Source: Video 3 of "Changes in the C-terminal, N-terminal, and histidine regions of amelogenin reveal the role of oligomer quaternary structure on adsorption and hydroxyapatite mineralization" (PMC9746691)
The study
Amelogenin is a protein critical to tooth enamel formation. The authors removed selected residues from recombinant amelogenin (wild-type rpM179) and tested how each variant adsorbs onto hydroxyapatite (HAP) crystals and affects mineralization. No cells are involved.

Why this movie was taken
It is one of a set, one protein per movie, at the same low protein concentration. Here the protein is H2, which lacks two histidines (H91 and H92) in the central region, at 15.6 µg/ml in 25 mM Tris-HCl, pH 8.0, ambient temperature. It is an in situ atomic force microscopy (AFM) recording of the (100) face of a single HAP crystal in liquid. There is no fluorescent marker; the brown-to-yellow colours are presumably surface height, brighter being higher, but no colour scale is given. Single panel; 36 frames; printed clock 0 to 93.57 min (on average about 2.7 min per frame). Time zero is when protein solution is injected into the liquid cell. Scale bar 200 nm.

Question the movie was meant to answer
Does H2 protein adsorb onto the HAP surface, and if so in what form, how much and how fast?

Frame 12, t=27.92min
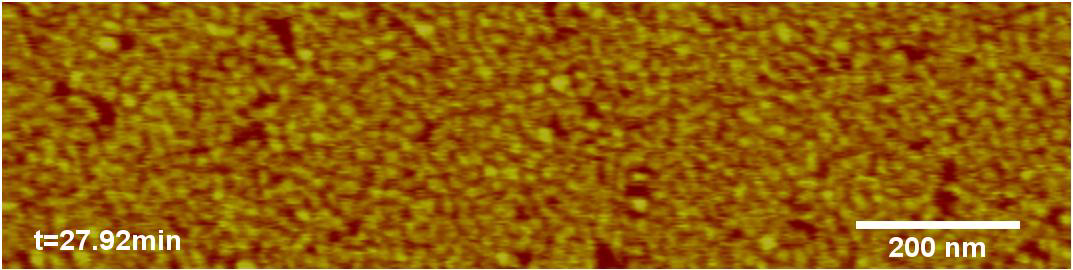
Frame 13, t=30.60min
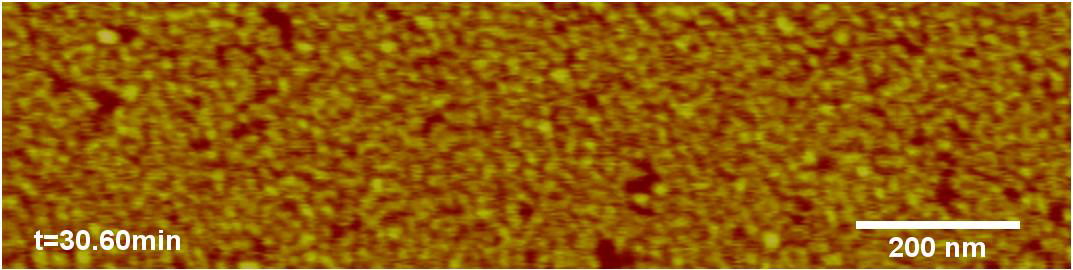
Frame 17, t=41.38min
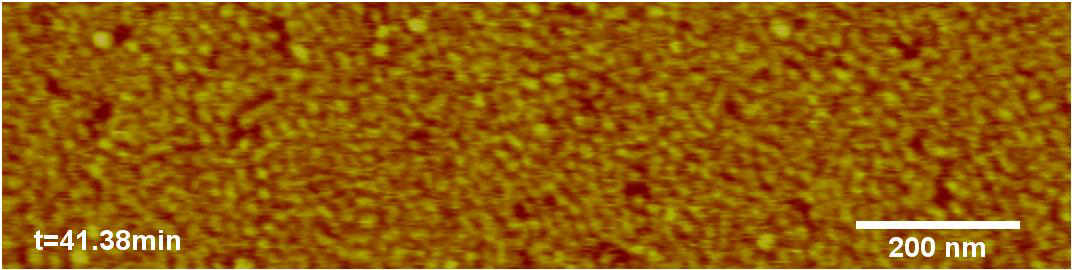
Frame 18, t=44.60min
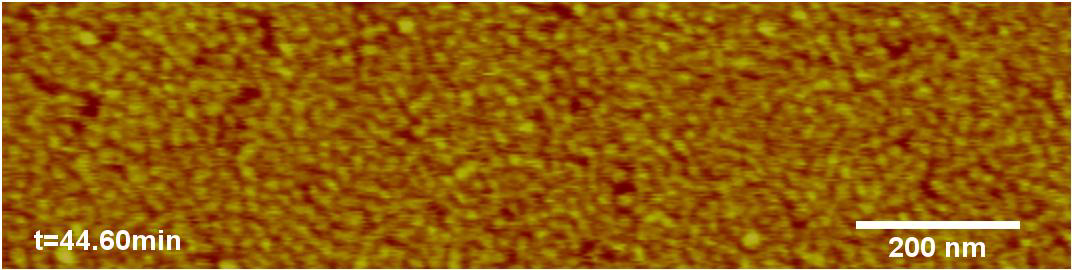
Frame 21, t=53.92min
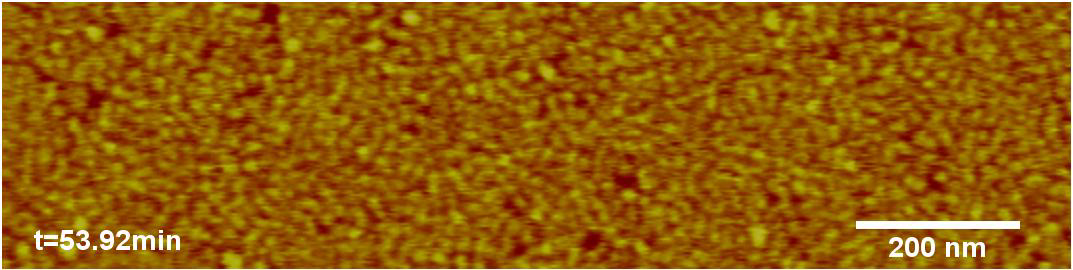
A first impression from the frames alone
The saturated H2 layer keeps reorganising while its coverage barely changes. Frames: from about 28 min coverage creeps up only slowly, yet the fine particle pattern differs from scan to scan and neighbouring vacancies open and close in opposite directions within about three minutes, while a few tall particles hold their places. The earlier notes measured a successive-scan correlation of about 0.6, falling to about a quarter over nearly an hour. A gradual further fall is not what constant scan noise alone would give. Inference: bound oligomers exchange with solution, hop into neighbouring vacancies or change shape, so attachment is dynamic even at saturation. Slow tip wear or tip-driven displacement are the main rivals.

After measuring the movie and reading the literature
Nearly full H2 protein layer keeps changing pattern
In the one movie examined, after the enamel protein variant H2 has covered most of a mineral surface its fine bumpy pattern keeps changing over about 20 minutes while coverage hardly changes, but the movie cannot tell exchange with solution from local reshaping or disturbance by the microscope tip.

Does an amelogenin film stop changing once the crystal is covered? Cause cannot be tested here: there is no unscanned area, force series, buffer flush or second H2 movie. What can be tested is whether the pattern changes, and in the one H2 movie it does.

Published coverage is near flat after about 60 min (Fig. 3A), and deep vacancies shrink from 2.2% to about 0.9% of the area. After drift correction, film patches correlate at 0.63 between successive scans, 0.49 after four, 0.36 after twelve and 0.31 after twenty, against 0.11 for unrelated patches. Constant noise lowers all lags equally, so it does not explain the continuing fall. Interleaved three-scan averages agree at 0.82, then 0.57 eight frames on and 0.41 twenty frames on. Decay is similar in frames 12-24 and 24-36 and larger in patches poor in vacancies, so filling is not the main cause. The time constant is near 20 min, with a stable part of 0.29. Of about 650 peaks, 48% are kept between adjacent averages, 26-27% across 30 min and 17% across an hour; chance is 6-7%.

Two parts of the first reading fare worse. Neighbouring vacancies are no more anticorrelated than random sites, though only 26 pairs were available. Tall particles last longer than most, but only 4 of the tallest 15 survive an hour.

Among four other proteins, one (H8) decays substantially, from 0.76 to 0.50 over twelve lags; SEKR, rpM179 and Delta end at 0.75, 0.76 and 0.89. In similar time windows, late H2 reaches 0.39 and SEKR 0.75. So the method can see a stable film. But H2 and H8 are also the most crowded, and low relief alone could produce this ranking.

Exchange with solution, hopping and reshaping would look alike, and tip disturbance remains a serious rival. Against the tip, layers of similar height (SEKR, Delta) hold their patterns under the same stated protocol, and longer intervals give lower correlation (r = -0.66). The second point is weak, because intervals vary little and scan rate may vary with them. Gradual tip change is unlikely, as feature widths shift only slightly and without steps.

The source paper reports net coverage and presumes that weaker binders exchange more; I found no measurement of turnover in the parts read. Its binding estimate places H2 above rpM179, so a labile H2 film would be mildly unexpected. Changing adsorbed protein layers are an ordinary idea; the new element is this measurement, with its mechanism open.

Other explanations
1. Tip-driven displacement or reshaping (0.33). For: repeated tapping over one area; per-movie forces are not given; no unscanned control. Against: SEKR (2.9 nm) and Delta (2.2 nm), similar in height to H2 (2.6 nm), keep their patterns under the same stated protocol, and the interval effect. Not excluded.
2. Constant noise plus drift only (0.04). Explains part of each frame-to-frame loss, not the continuing fall.
3. Gradual tip change (0.05). Autocorrelation widths shift only slightly (x at 7 px 0.46 to 0.36, y 0.14 to 0.09) and the matrix has no block steps.
4. Net filling (0.03 as the main cause). Real early, but decay is similar on the plateau and larger away from vacancies.
5. Crowding and low relief. Height contrast falls with coverage, so tiny height or conformational changes can dominate. This alone could produce the ranking among proteins; it is not separable from protein identity here.

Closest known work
Nearest opened: PMC9746691, the source paper. Same movie; it presumes exchange at equilibrium but reports only net coverage. Left as new: a measured loss of pattern in the near-saturated H2 film and its comparison with four other films; exchange itself is not shown.
PMC12123461 (passages opened): high-speed AFM of peptide nanowire desorption after water exchange; direct detachment, but a different molecule and driven by dilution rather than at steady coverage.
PMC4324961 (abstract only): high-speed AFM of cytochrome c adsorbing on an electrode.
PMC8124256 (abstract only): reversible and irreversible myoglobin adsorption on silica by ensemble methods.
Tao et al. 2015 and 2019, cited by the source, were not found by search or read, so prior reporting there cannot be excluded.

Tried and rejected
Against the first reading: no excess vacancy anticorrelation; only 4 of 15 tallest particles kept over an hour; a floor of 0.29 means part of the pattern is stable; the lag-1 correlation itself (0.63) is partly noise. Alternating scan-direction test (image row by pair parity): no gradient, uninformative. The surrogate missed its intended level. Windows differ between movies, and the rpM179 window contains a long gap (between 90 and 244 min), so its lag-12 value is not time-matched. First registration and two correlation runs failed and were not used. Searches found no report of turnover in adsorbed amelogenin films. Not run: Video 9, trace/retrace, raw heights.

